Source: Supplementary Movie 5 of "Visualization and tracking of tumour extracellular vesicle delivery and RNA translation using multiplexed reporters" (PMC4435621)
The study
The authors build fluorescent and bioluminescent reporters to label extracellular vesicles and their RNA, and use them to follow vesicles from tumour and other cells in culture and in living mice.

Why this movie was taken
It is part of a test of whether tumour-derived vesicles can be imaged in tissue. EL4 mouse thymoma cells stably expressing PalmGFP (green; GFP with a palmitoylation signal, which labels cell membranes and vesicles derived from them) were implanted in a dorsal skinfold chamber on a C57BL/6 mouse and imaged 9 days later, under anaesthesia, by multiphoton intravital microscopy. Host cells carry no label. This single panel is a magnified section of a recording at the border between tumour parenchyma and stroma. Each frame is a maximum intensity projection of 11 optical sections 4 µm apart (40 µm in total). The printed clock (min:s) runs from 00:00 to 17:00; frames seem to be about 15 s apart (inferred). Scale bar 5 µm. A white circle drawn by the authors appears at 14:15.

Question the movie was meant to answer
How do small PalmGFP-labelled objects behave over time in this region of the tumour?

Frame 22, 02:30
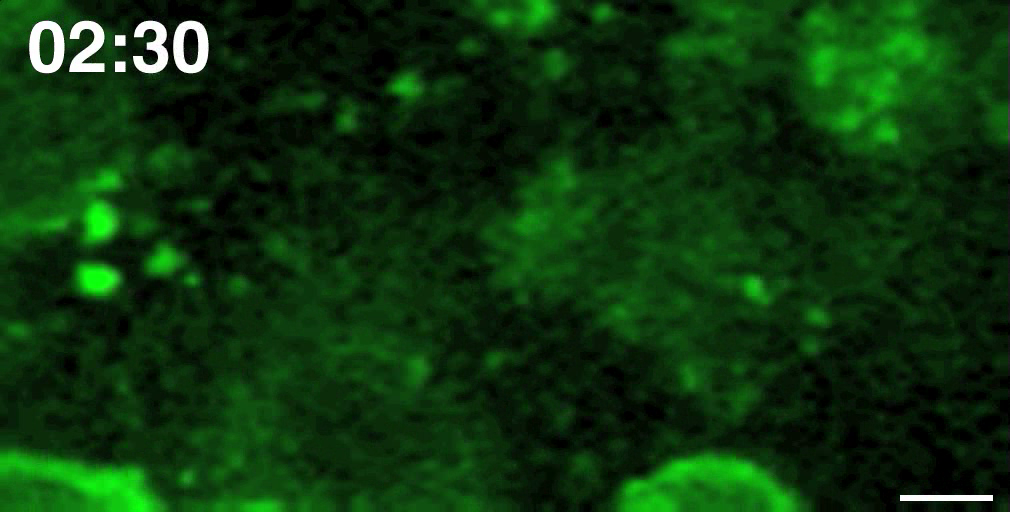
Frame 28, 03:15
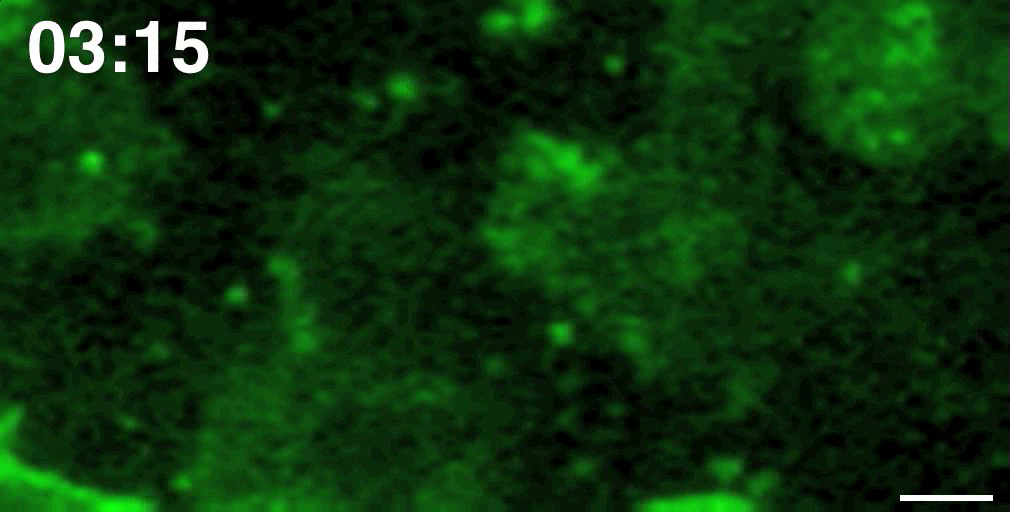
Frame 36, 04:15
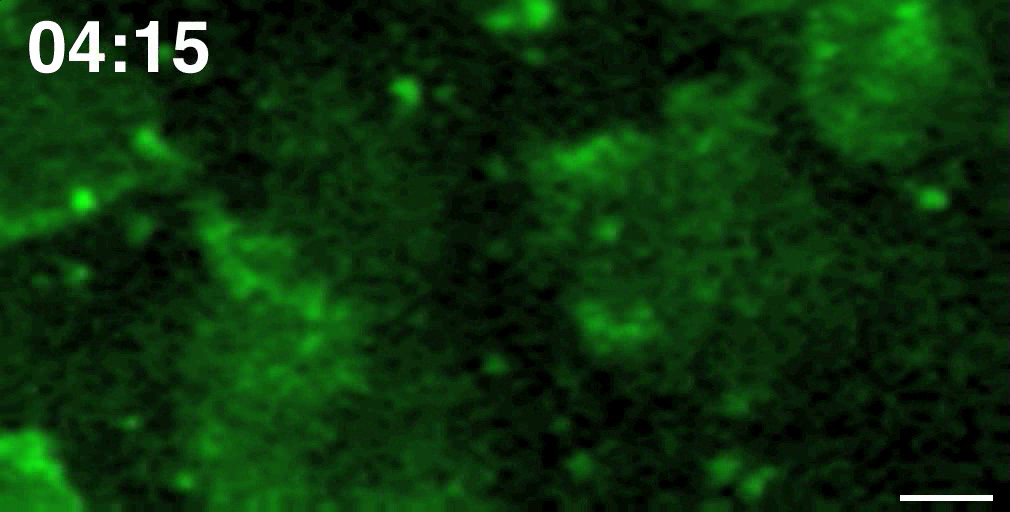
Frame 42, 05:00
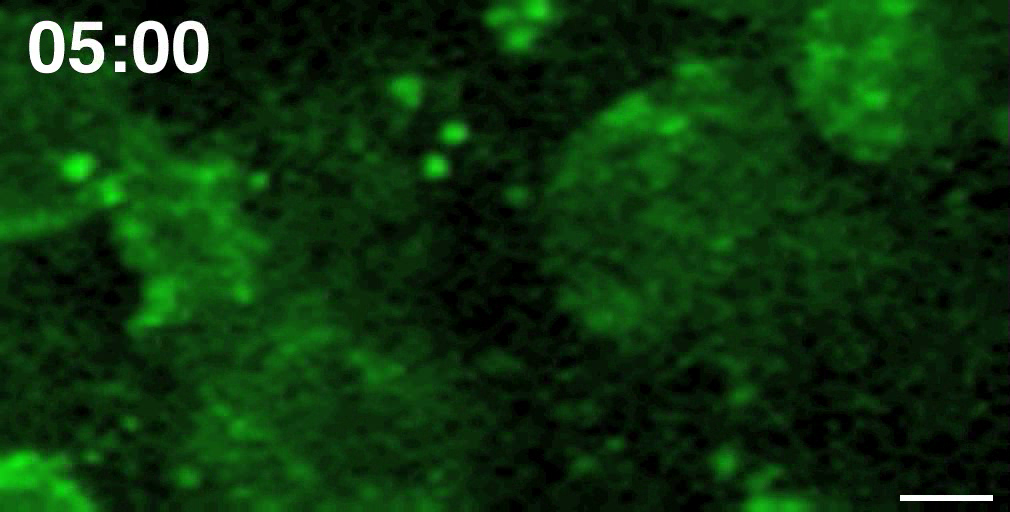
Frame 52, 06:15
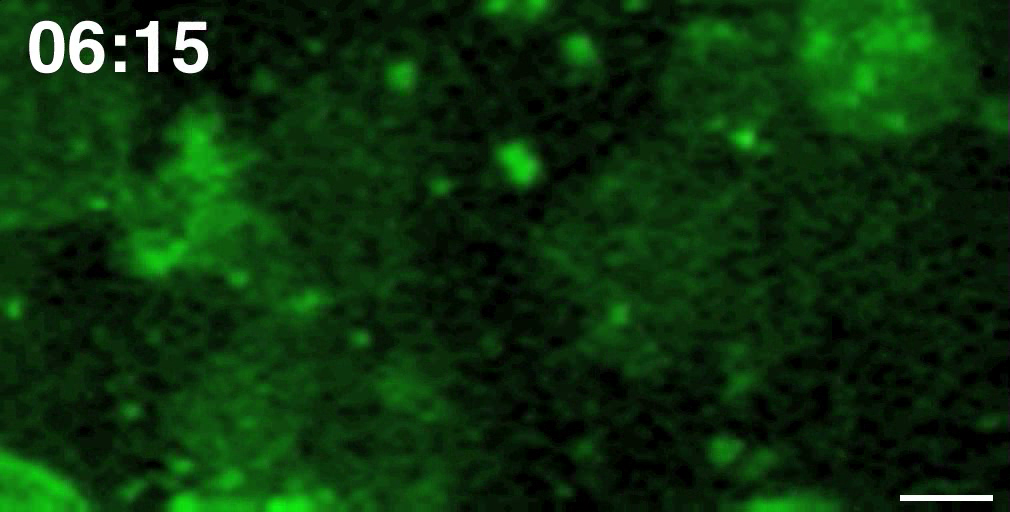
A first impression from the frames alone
Fast material repeatedly travels as small convoys that do not disperse. Frames: several long runs involve two or three bodies whose resolved separations change, yet remain about 1-4 µm while the group covers roughly 10-45 µm. Changing spacing argues against one rigid fragment. Inference: independent micrometre-sized particles in watery fluid should spread by many micrometres over the triplet's nearly three minutes, so simple flow does not explain the cohesion. A cell-sized compartment would: puncta could be cargo in or on one unlabelled host cell, which also fits bursts and pauses. Peak speed pulls the other way, being high for a leukocyte. A soft strand of membrane carried by flow, or a narrow channel, would reconcile speed with cohesion.

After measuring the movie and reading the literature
Tumour vesicle specks travel together, one clear case
One of four proposed travelling groups of glowing tumour fragments crossed about 50 µm of tissue in under three minutes without visibly spreading, as the authors already reported, but what holds it together is untested and slow scanning of a single jiggling particle is not ruled out.

No test of cause was possible: the files hold only projections, with no single slices, host-cell label or bead control. What follows is therefore a firm observation in one group and an inference about why.

Small PalmGFP-labelled bodies at the edge of this tumour move through dark gaps between tumour cells. The first reader saw repeated convoys. One of the four groups named stands up. From 14:15 to 17:00 it travels 50 µm along a fairly direct path (net/path 0.87), at 3-43 µm/min per step, showing more than one spot in 11 of 12 stacks, with its outermost members 1.3-3.1 µm apart. With assumed diffusion coefficients for watery fluid, independent bodies should have separated by about 11-28 µm, so something probably holds them together.

The other three do not show sustained cohesion. Earlier images are each shown twice, so the 02:30-03:00 group is two images of four spots up to 6.2 µm apart. The 07:00 doublet is one peak in the preceding images, and its likely successors are about 11 µm apart in the next. The 10:00-11:00 pair appears from a single spot and ends as one (links inferred). Across the movie, mobile spots have only a modest excess of close neighbours, and being multiple does not predict being multiple in the next stack, 0.20 against 0.21, though that linker is crude and unvalidated.

The likeliest cause for the triplet is a physical link: cargo of an unlabelled host cell, or a soft aggregate. Speed is high against mean T-cell speeds in similar chambers, no cell is visible, and the group's axis does not persist significantly. One rival was missed. Each image flattens 11 slices taken over about 15 s, so a single jiggling particle could be caught in several slices and shown as a pair or trio whose spacing never grows. Simulation reproduces the spacing, but with a sharp axial focus 0-31% of simulated stacks are multiple, against 11 of 12 observed; alignment and step tests also give it no support. The Methods passage does not say how slices were timed or averaged. I put this at about 30%. Raw slices would settle it: true members can share a slice, repeated exposures normally cannot.

The finding is not new. The paper reports small, fast-moving clusters, suggests a motile unlabelled immune cell, circles this group and shows it in Fig. 5c. Movies 2 and 7 have too few mobile spots to test cohesion, and Movie 3 is the parent recording. Supplementary pages other than page 7 were not viewed.

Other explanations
1. One jiggling particle caught several times within one z-stack and flattened by the maximum projection (about 30% for the triplet; more plausible for brief doublets). An 11-slice stack about every 15 s allows roughly 1.4 s per slice (inferred). FOR: it gives changing spacing that never grows and a varying number of spots; simulation with D=0.3-1.0 µm²/s and axial widths of 3-8 µm gives median separations 1.3-2.6 µm, like the observed 2.15; brighter groups are more often multiple (0.03, 0.19, 0.33 by brightness third), though true groups or easier detection of partners predict that too. AGAINST: with a sharp axial focus (2-4 µm) and 4 µm slices only 0-31% of simulated stacks are multiple, and 36-65% at 6 µm, whereas 11 of 12 triplet stacks are; 8 µm with D of 0.3 or more (78-88%), or within-slice averaging, would be needed, and neither is documented. The path is strongly directed, separation does not track step (r=-0.05) and the axis is not aligned with motion.
2. Coincidental neighbours in a crowded gap (about 10% for the triplet; a likely account of some short doublets). FOR: 6.4 mobile spots per frame in about 1,050 µm², and the time-shift null supplies most close neighbours. AGAINST: 11 of 12 consecutive stacks.
3. Plain flow of independent bodies: unlikely if the fluid is watery; a viscous or narrow channel is not excluded, since fluid viscosity was not measured.
4. Duplicated frames or drift: duplication exaggerates persistence before frame 114 but not in 114-125; static spots stay put while the group moves.

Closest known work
PMC4435621 (source, opened): nearest; same observation and same host-cell reading. Left as new: only a measurement of the circled group, the finding that 3 of 4 named groups do not show sustained cohesion, and an untested within-stack rival. PMC4448148 (opened, passages): intravital imaging of EVs up to 2.5 µm released by mammary tumours, maximum projections of 5 planes; the passages read show release and uptake, not moving clusters. PMC8384253 (opened, passages): membrane-tethered fluorophore EVs moving in zebrafish pericardial fluid and blood and taken into macrophages; no cohesive convoys in tumour in the passages read. PMC9913970 (opened, passages): T-cell speeds in dorsal skinfold tumours, used only as a speed reference. PMC5499208 (abstract opening only, not opened): maximum projections can mislead in general; this multiple-exposure case was not checked there.

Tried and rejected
Automatic circle fitting for frames 114 and 116 failed, so the steps printed in a check are invalid; redone in a check. Axis-motion alignment, expected from drift plus multiple exposure, was not significant. Axis persistence, expected from a solid body, was not significant (p=0.08). Separation-step correlation was absent. Group-persistence script crashed and was rerun; it found no persistence in the main movie, and it is unvalidated. Distinct images in Movies 2, 3 and 7 were overcounted (130-148, about 120 expected), so static/mobile labels there are slightly contaminated. The static-spot comparison in a check is weakened because its time-shift null contains the same stationary spots. Not possible: single-slice depth check, bead control, host-cell label.

